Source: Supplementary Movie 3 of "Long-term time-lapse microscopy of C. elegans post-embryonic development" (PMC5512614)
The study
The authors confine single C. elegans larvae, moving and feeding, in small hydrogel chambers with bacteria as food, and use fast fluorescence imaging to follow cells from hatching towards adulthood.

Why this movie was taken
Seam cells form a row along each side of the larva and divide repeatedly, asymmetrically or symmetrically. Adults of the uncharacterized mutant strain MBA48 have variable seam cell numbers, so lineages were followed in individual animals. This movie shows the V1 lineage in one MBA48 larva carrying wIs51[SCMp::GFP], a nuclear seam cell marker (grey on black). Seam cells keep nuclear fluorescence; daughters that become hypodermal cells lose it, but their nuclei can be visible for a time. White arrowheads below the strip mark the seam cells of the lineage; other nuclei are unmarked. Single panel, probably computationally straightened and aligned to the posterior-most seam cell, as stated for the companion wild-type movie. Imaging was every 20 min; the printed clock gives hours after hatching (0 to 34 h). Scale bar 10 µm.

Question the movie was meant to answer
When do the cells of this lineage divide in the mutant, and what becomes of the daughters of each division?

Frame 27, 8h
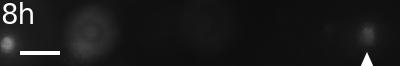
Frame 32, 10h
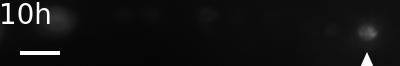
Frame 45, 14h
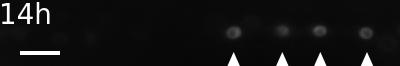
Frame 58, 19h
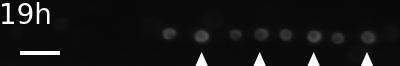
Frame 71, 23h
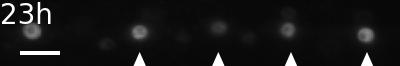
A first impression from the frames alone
The second L2 division loses its anterior hypodermal fate in both branches, and the extra cells re-enter the cycle at L3. Frames: four marked nuclei of comparable SCMp::GFP persist from about 13 to 17 h, and all four divide at 18-19 h, including the first and third cells. Established knowledge: in wild type this second L2 round is asymmetric, and its anterior daughters leave the seam without dividing again. Inference: this is a stage-restricted fate switch, because L1, L3 and L4 look asymmetric. It could be a repeat of the symmetric L2 programme (heterochronic), excess RNT-1/BRO-1 activity, or a transient loss of Wnt asymmetry. Both branches fail together, which suggests a cue shared through the stage more than independent noise in each cell.

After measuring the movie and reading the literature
Mutant worm skin stem cells double one extra time
In this one mutant larva, a division that should give one stem cell and one skin cell gave two stem cells in both branches of the V1 lineage, leaving four instead of two; the authors' caption and lineage figure already report it.

What cannot be settled comes first: the movie has no junction, POP-1 or RNT-1/BRO-1 marker, there is one MBA48 larva, and Fig. 2f's four-cell example is very probably the same animal. Cause and frequency are therefore untested here.

Seam cells are the stem-like cells of the worm's skin. In L2, V1's descendant first divides symmetrically; each daughter then divides asymmetrically, the anterior product becoming hypodermis. Wild type enters L3 with two V1 seam cells.

In this larva, 2 of 2 late-L2 divisions left both products in the seam. The first L2 division is caught at frame 34 and four nuclei are present from frame 39. From 3.0 to 5.3 h after division, all 16 anterior/posterior brightness ratios lie between 0.81 and 1.98; in the sharpest frame they are 1.01 and 1.09. Then 4 of 4 cells divide at frames 56-58, the posterior pair one frame ahead. The same measurement finds fading where it should: to 0.05-0.31 by frame 67 after this larva's L3 round, and to 0.13 or less by frame 51 in the wild-type late-L2 round.

Not everything is clean. Blurred mutant frame 46 gives 0.50 and 0.74. One wild-type anterior cell stays at over 0.8 of its sister for about 2 h, so early brightness proves nothing; late persistence and division carry the case. L4 ratios are noisy, falling to 0.01-0.52 only in frames 93-102.

The fate change is thus supported for this lineage. The inference of a cue shared by both branches is not: it rests on one lineage, three of four published V1 examples have a one-branch error, though of other types or stages, and the authors call errors stochastic. Stage restriction also describes this lineage only, since the strain's errors are mostly at L3 and L4. A heterochronic repeat is not needed, because the interval between the two L2 divisions matches wild type and no extra round occurs.

None of it is new. The caption states that the third division is symmetric in both cells and leaves four seam cells, and Fig. 2f Animal 2 draws the later L3 and L4 divisions. The nearest independent result is forced RNT-1/BRO-1 before this same division, after which anterior daughters divide in L3 as seam cells; lin-22 mutants show related errors. These make both mechanisms plausible without testing either in MBA48.

Verdict: real, intended and fully reported by the authors. Only the correlation between sister branches remains an open question.

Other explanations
1. Delayed hypodermal differentiation with lingering GFP. For: one wild-type anterior sister stays bright for about 2 h. Against: equal brightness to 5.3 h and division of both extra cells at L3. Under 3%.
2. Neighbours miscounted as V1 descendants. Against: the four arise from two at frame 39 and stay contiguous. Under 2%.
3. Focus or display scaling. For: single-frame ratios scatter 0.50-1.98. Against: the scatter lies on both sides of 1, and the same method finds fading in wild-type L2 and mutant L3. Under 1%.
4. Heterochronic repeat of the early L2 programme. For: two symmetric divisions in succession. Against: no extra round; the second division follows after 5 frames, as in wild type (frame 36-37 to 41-42). About 10% as mechanism; no heterochronic marker to test it.
5. Independent errors in each branch versus a shared cue. Not separable from one lineage.

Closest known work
PMC5512614 (source, opened): the same result, very probably the same larva. 
PMC6899014 (opened, passages), nearest independent paper: heat-shock RNT-1/BRO-1 before the late-L2 division made anterior daughters fail to differentiate or fuse, then divide in L3 as normal seam cells, without extra divisions; mean seam number 16 to 21. Same outcome; differs in being induced and mechanistic.
PMC5690688 (opened, passages): lin-22; stochastic gain of symmetric divisions, mostly L3/L4; equal POP-1 in 21.9% of late-L2 V pairs versus 5.3% in wild type.
PMC8168469 (opened, passages): nath-10; seam duplications, mostly V2, variance rising from L1/L2.
PMC8105389 and PMC8166903 (opened, passages): eff-1 and egl-18; no MBA48 found.
PMC13439692, PMC3711040, PMC3310729: search openings only.
Left as new: nothing shown. Sister-branch correlation in MBA48 is an untested question.

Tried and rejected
Looked for fading of the extra cells from frame 39 to 55: none beyond blurred frame 46. Ran one sister-ratio measurement on mutant L2, wild-type L2, mutant L3 and mutant L4; L4 came out noisy. Tested whether Fig. 2f Animal 2 is an independent case: times match to 0.05 h, so not. The first peak list also caught arrowhead tips and is not used for ratios; the earlier quoted L3 numbers are replaced by a check. Repeated frames: none in 33-67. MBA48's gene: not found in searches.

